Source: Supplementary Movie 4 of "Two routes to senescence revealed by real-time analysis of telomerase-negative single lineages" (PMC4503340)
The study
The authors grow Saccharomyces cerevisiae in a microfluidic device with small dead-end microcavities, switch telomerase off, and follow individual lineages division by division. They do this in several mutants of DNA damage signalling and repair.

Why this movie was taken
It shows a representative lineage of a TetO2-TLC1 rad51Δ strain (yT641). TLC1, the telomerase RNA, is repressed by doxycycline; Rad51, a recombinase used in homologous recombination, is deleted. Phase contrast (grey) is overlaid with Cdc10-mCherry (red), a septin ring protein seen at the bud neck from bud formation to cytokinesis. One microcavity is shown; the tracked cell is the one at its closed tip, which may be replaced by its daughter. Cells grew about 23 h in the device before doxycycline (30 µg/ml) was added; the switch is not marked in the frames seen. Images every 10 min at 30 °C; printed clock 0 h 0 min to 64 h 50 min. No scale bar.

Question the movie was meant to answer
How do cells without Rad51 grow, divide and survive before and after telomerase is switched off?

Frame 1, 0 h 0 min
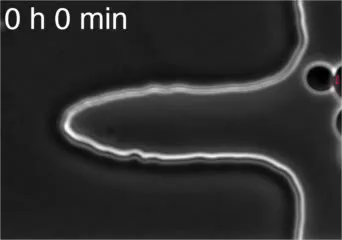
These budding yeast cells still have active telomerase, because without doxycycline the TetO2 promoter transcribes TLC1, the RNA template that telomerase copies to extend chromosome ends. They already lack Rad51, the recombinase that normally coats single-stranded DNA and drives strand invasion, for example to repair breaks or restart damaged replication forks. The first 23 h therefore show what Rad51 loss alone costs. Doxycycline will then stop new TLC1 synthesis, and telomeres should shorten by a few base pairs per division. In other telomerase-negative yeast, short telomeres eventually activate the Mec1 checkpoint and arrest cells before anaphase, while recombination helps cells tolerate damage before senescence.

Each cycle, septins including Cdc10 assemble at the bud neck, scaffold growth and cytokinesis, then disassemble, so the ring's lifetime reports the budded part of the cycle and a persistent ring would suggest a delay or arrest.

No lineage is established yet: the dead-end cavity is empty, with a few cells at its mouth. One smooth, round cell abuts a neighbour with Cdc10 signal near their junction, so they are probably a mother and large bud approaching division, though the pair is cut off by the field edge. A cell must still enter and settle at the closed tip.

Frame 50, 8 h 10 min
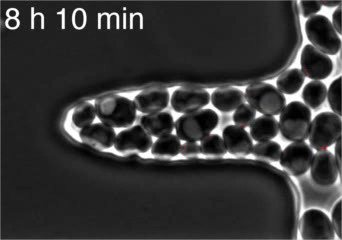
Rad51-less cells with telomerase still on are proliferating fast enough to colonise the cavity. A few cells at the mouth become a packed front that reaches halfway in by 4 h and the closed tip by 6 h 50 min. Their growth and budding probably push neighbours inward, since the dead end has no through-flow, though cells arriving from the main channel may add to the crowd. Cdc10 rings at many necks, beside buds of different sizes, show that the population cycles asynchronously.

One pair already hesitates in mitosis. Its Cdc10 ring joins two full-sized cells from 3 h 20 min to 5 h 40 min, and both swell during those 2 h 20 min or more. The ring then disappears and the larger cell buds again at once, at about 6 h, making an elongated bud whose ring lasts until at least 7 h 40 min. A reversible G2/M delay, probably from spontaneous damage left unrepaired without Rad51, fits best. Age could contribute, and checkpoint activity is not reported here. Such long cycles are very rare in telomerase-positive cells that have Rad51 [PMC8502270].

A small cell now occupies the tip, so lineage tracking can begin.

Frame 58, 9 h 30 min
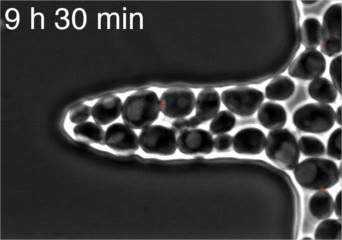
Rad51-less cells with active telomerase are still dividing, and new daughters are taking over the closed tip. One of the two cells there starts a small bud into the tip by 8 h 40 min, and the bud enlarges over the next 20 min with faint Cdc10 at the presumed neck. The other then appears to bud inward too. By 9 h 30 min two smaller cells fill the tip, with their probable mothers one place nearer the mouth, so the tracked lineage can pass from mother to daughter. Growth against the wall probably drives this displacement.

Further out, a large vacuolated cell makes a bud that grows from a speck at 8 h 20 min to nearly its own size at 9 h 30 min. Its Cdc10 ring lasts at least 50 min, as expected for an ordinary budded phase, so I see no arrest here. Mid-cavity, a cell with a thin, bent extension could be an abnormal bud or one squeezed between neighbours.

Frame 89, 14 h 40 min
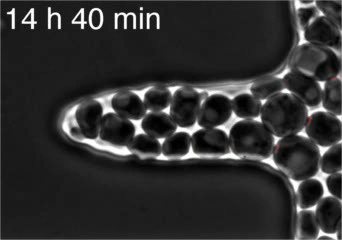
The Rad51-less lineage still proliferates with telomerase on, and cavity growth has settled into turnover. Births keep the cavity packed. Since it cannot hold more, cells are displaced toward the mouth, and the tip changes occupants repeatedly, consistent with daughters replacing mothers. At 14 h 40 min a bean-shaped cell sits there with a tiny body in the newly opened space beyond it, most likely a new bud.

Two pairs, however, linger in the budded state. Their Cdc10 rings are visible from 13 h to 13 h 10 min and are still there at 14 h 40 min, at least 1 h 30 min, while the cells round up, swell and drift toward the mouth together. Since Cdc10 was too faint to see across the whole field just before, the rings may be older. Both pairs have therefore spent longer budded than the vacuolated cell seen earlier, whose ring lasted about 50 min. G2/M delay from damage left unrepaired without Rad51 is a probable cause; replicative age is another.

A pale, irregular body beside the wall at 10 h 20 min is a bud lying partly out of focus: Cdc10 marks its neck with a vacuolated cell, and it grows into an ordinary compact cell within about 40 min. I see no clear death before telomerase loss.

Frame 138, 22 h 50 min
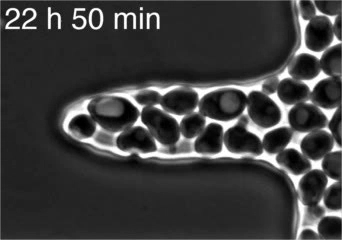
Rad51-less cells with telomerase still on are keeping up steady turnover, so this is close to the baseline against which doxycycline, due at about 23 h, must be judged. The very large cells at the mouth are replaced by mostly smaller ones by 17 h 20 min. Displacement into the main channel probably removed them, so they did not take over the population.

At the tip, the tiny body beyond the bean-shaped cell is a small round cell by 14 h 50 min, so it was a bud that grew. Another small round cell sits there at 17 h 20 min, followed by larger, vacuolated occupants from 18 h 40 min to 21 h 30 min. At 22 h 20 min a bud appears on the tip side of the large vacuolated cell, its only neighbour there, and within half an hour is a small cell filling the tip, so the lineage probably passes to this daughter. A large vacuole evidently does not prevent budding.

Cdc10 falls below visibility in the whole field after about 15 h 10 min, while small buds still appear. Since budding needs septins, a detection or display limit is likelier than ring loss. Division timing must now be read from buds.

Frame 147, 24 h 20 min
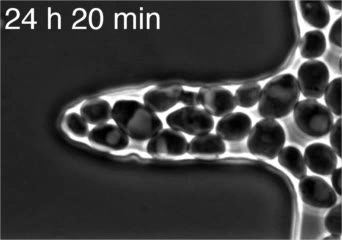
Doxycycline should have just reached these Rad51-less cells, yet they keep growing and budding as before. That is expected: repression stops new TLC1 transcription, but existing telomerase RNA must still decay or be diluted. Even without telomerase, yeast telomeres lose only a few base pairs per division, so one cycle would barely shorten them.

The small tip cell enlarges until 23 h 40 min, consistent with a daughter growing through G1 before committing to a new cycle. A tiny body appears beside it at 23 h 50 min, and two small bodies occupy the tip region by 24 h 0 min and enlarge over the next 20 min. One is probably its bud; the other may belong to the large vacuolated neighbour, but without visible Cdc10 the parentage is uncertain. The former tip cell is pushed toward the mouth, so a probable daughter may inherit the lineage position.

The vacuolated neighbour persists throughout, but its size alone does not show arrest. Nothing here can yet be attributed to telomere shortening.

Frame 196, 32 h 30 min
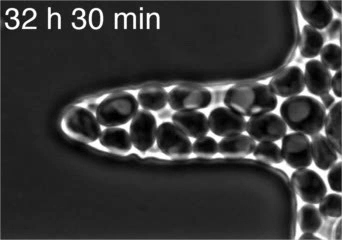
About nine hours after doxycycline, these Rad51-less cells are still growing and budding, with no sign of a population-wide arrest. At the tip, buds appear at about 25 h 10 min, 27 h, 28 h 20 min, 29 h 40 min and 31 h 20 min, roughly every 80 to 110 min, which is ordinary cycling. The buds of 27 h and 29 h 40 min grow into the tip itself and take it over, so the lineage passes from mother to daughter. Without visible Cdc10 these are budding times rather than divisions, and a few parentages are inferred from contact. If telomerase was lost soon after the switch, this lineage has made about six cycles, perhaps losing about 20 bp of telomere, too little to expect widespread Mec1 signalling.

Large vacuolated cells, conspicuous around 27–28 h, are then largely replaced by compact ones, so swelling is not accumulating as a senescent population would show. A few vacuolated cells remain, as before doxycycline. A small, pale mid-cavity body at 29 h 50 min becomes a compact cell over the next half hour, so it was probably a growing bud.

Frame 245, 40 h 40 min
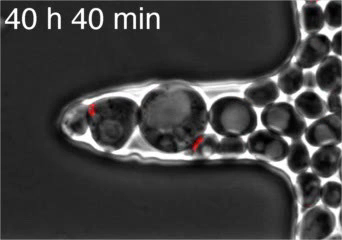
The tip lineage enters its first long delay about 10 h after doxycycline, while cells near the mouth still bud at mostly ordinary sizes. The tip cell puts out a bud on its mouthward side at about 32 h 50 min. The bud reaches ordinary cell size within an hour or so but does not leave: Cdc10, when it becomes visible again in the whole field at about 35 h, lies at their junction until 36 h 30 min. During these nearly 4 h budded the mother swells and its vacuole enlarges, as expected when the cell cycle stalls but growth continues. A Mec1-dependent G2/M arrest is likely, though no checkpoint marker is shown.

The stall is reversible. The ring is gone at 36 h 40 min, and a new one forms facing the tip at 36 h 50 min. The next bud is visible by 37 h, fills the tip, and keeps its ring until 39 h 30 min, about 2 h 40 min. By 40 h both cells have assembled new rings almost together: the former bud, still wedge-shaped, buds into the tip, and the giant mother buds on its mouthward side.

A short telomere, or damage left unrepaired without Rad51, could delay anaphase until repair or adaptation; these frames cannot distinguish them. The simultaneous return of Cdc10 across cells supports the detection-limit reading.

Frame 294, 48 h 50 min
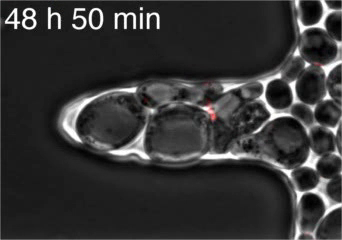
The tip lineage is passing through a long mitotic delay, and its giant mother dies. Cdc10 stays at the neck beside the tip bud until 45 h 30 min, some 5.5 h after the ring formed, while the bud grows to its mother's size. This is far beyond a normal budded phase and strengthens the case for G2/M arrest, probably Mec1-dependent.

The ring is gone at 45 h 40 min, and by 46 h 10 min both cells have new Cdc10 on their wall-facing shoulders, where elongated buds follow. The arrest therefore ended, through repair or adaptation. The tip cell's ring fades at about 48 h 30 min, so its bud, moulded along the wall, has probably separated; the other cell's ring persists.

The giant mother also completes a slow cycle: its ring disappears after 43 h 10 min, about 3 h after forming, leaving a large daughter toward the mouth. Then, between 44 h 30 min and 44 h 40 min, the giant abruptly turns pale and bright-edged, as a cell does when its membrane fails and its contents thin out. The corpse wrinkles over the next hours and collapses between 48 h 20 min and 48 h 50 min. A diffuse red-channel signal appears in it only at 45 h 30 min, after death, so it is likelier autofluorescence than septin.

Cells outside remain mostly compact, so this is a failure of one lineage. Short telomeres, Rad51 loss or age could each contribute.

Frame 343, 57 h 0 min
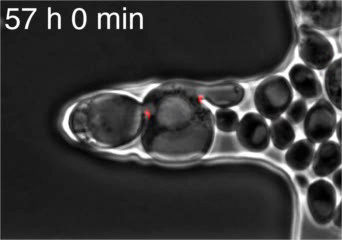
The tip lineage is now failing: one cell dies while still budded, another stops budding and a third appears held in a mitotic arrest. The daughter squeezed along the wall forms a new Cdc10 ring at 49 h 10 min, and by 50 h 10 min its bud is visible in the gap between the two large cells. The bud swells to giant size, yet the ring remains through 57 h. Its two spots move steadily apart, about threefold between 50 h 50 min and 57 h, as the waist between mother and bud widens and disappears. From 52 h 30 min a vacuole extends straight through that waist. An open, stretching neck seen edge-on, with no cytokinesis, therefore fits better than two separate rings. Nearly 8 h with a ring fits persistent Mec1 signalling without repair or adaptation.

The other giant has carried Cdc10 on its mouthward side since 46 h. Between 52 h 20 min and 52 h 30 min it shrinks into a speckled corpse, with traces of the ring still on it, so it lyses after more than 6 h without completing division. Its remains are carried toward the mouth by about 53 h 30 min, and compact cells move into the space.

The tip cell makes no visible bud after losing its ring at about 48 h 30 min, and its far end turns granular, suggesting decline. Fates differ sharply between lineages; short telomeres and unrepaired damage remain inseparable here.

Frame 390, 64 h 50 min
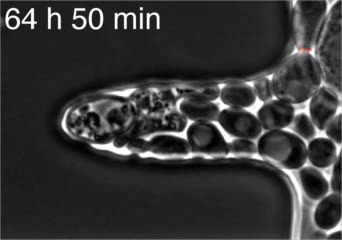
The tip lineage ends here in death, about 41 h after doxycycline. Cdc10 marks the arrested giant through 63 h 30 min, more than 14 h after the ring formed, with no visible division, so this arrest looks terminal, unlike the earlier delays. In other telomerase-negative yeast the last cycle before death is likewise the longest, with a median of about 12 h [PMC8502270]. Growth gives way to decline: several pale, probably vacuolar compartments merge after about 60 h into one that fills most of the giant by 61 h 20 min, and the remaining cytoplasm turns bright and granular by 63 h 10 min.

Between 63 h 30 min and 63 h 40 min the giant, its lobe along the wall and the tip cell all collapse into grainy remains within one interval, and the last Cdc10 signal is gone at 63 h 50 min. The tip cell had not budded for about 15 h and was granular only at its far end. Three bodies failing together suggests a shared cause, perhaps incomplete separation or damage spreading from the lysing giant, but coincidence is possible. Compact neighbours survive and push into the freed space, so a general insult is unlikely. A large pair at the mouth carries Cdc10.

Unresolved Mec1 signalling followed by vacuolar rupture is plausible but not shown. This lineage alone cannot separate telomere loss from damage left by Rad51 absence.

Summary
Rad51-less yeast with active telomerase colonise the cavity by about 7 h and keep it packed. Births displace cells toward the mouth, and daughters repeatedly take over the tip. A few cells already linger budded: one pair keeps its Cdc10 ring for at least 2 h 20 min (3 h 20 min to 5 h 40 min) and then rebuds, and two others for at least 1 h 30 min around 13–15 h. Doxycycline, due at about 23 h, changes nothing at first. The tip lineage buds roughly every 80 to 110 min until about 32 h 50 min.

That bud stays attached until 36 h 40 min while its mother swells. Long budded phases follow: 36 h 50 min to 39 h 30 min, then 40 h to 45 h 30 min in the daughter. Each ends with ring loss and rebudding, suggesting repair or adaptation after probably Mec1-dependent G2/M arrests. The giant mother dies at about 44 h 40 min, after shedding its last bud. A second giant lyses at about 52 h 30 min, still budded after 6 h. A last giant carries Cdc10 from 49 h 10 min to 63 h 30 min without visible division. It and the tip cell, unbudded for 15 h, collapse together by 63 h 40 min, while compact neighbours persist.

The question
The movie answers partly. Before doxycycline, cells without Rad51 grow and bud steadily, but some pass through long, reversible budded delays, so Rad51 loss probably has a cost even with telomerase on; I see no clear death. After doxycycline, this lineage cycles normally for roughly 10 h, about seven buddings, then goes through reversible delays, a terminal arrest and death about 41 h after the switch. In the companion Rad51-containing lineage, doxycycline was added at about 19 h and the final run of swelling and persistent Cdc10 begins only around 72 h, so failure came much earlier here. That is one lineage each, and lineages vary. Cdc10 was undetectable from about 15 h 20 min to 34 h 40 min, so divisions then are inferred from buds. Without an undoxycyclined Rad51-less lineage, telomere loss, missing repair and age cannot be separated.

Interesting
First, Cdc10 spots at the last giant's neck move apart about threefold between 50 h 50 min and 57 h, while a vacuole passes through the waist. Septins may fail to hold neck width during prolonged arrest. I am confident of the separation and fairly confident that it is one open neck; three-dimensional septin imaging with a membrane marker would tell.

Second, the tip cell and the arrested giant with its lobe collapse within the same 10 min, between 63 h 30 min and 63 h 40 min, though nearby cells survive. They might still share cytoplasm after incomplete cytokinesis, or one death may have damaged the other. I am sure of the timing, not the cause; photobleaching a cytoplasmic GFP in one cell would reveal exchange.

Third, deaths are abrupt but come in different cell-cycle states: the first giant dies about 1.5 h after its ring is lost, the second and the last while still budded, the tip cell after hours unbudded. What they share is earlier overgrowth, and in the last giant vacuoles merge and fill the cell after 60 h. Overgrowth that dilutes cytoplasm, or vacuole rupture, could kill them. I am confident of the order, not the mechanism; a vacuole-membrane marker with a viability dye, and slowing growth during arrest, would test it.

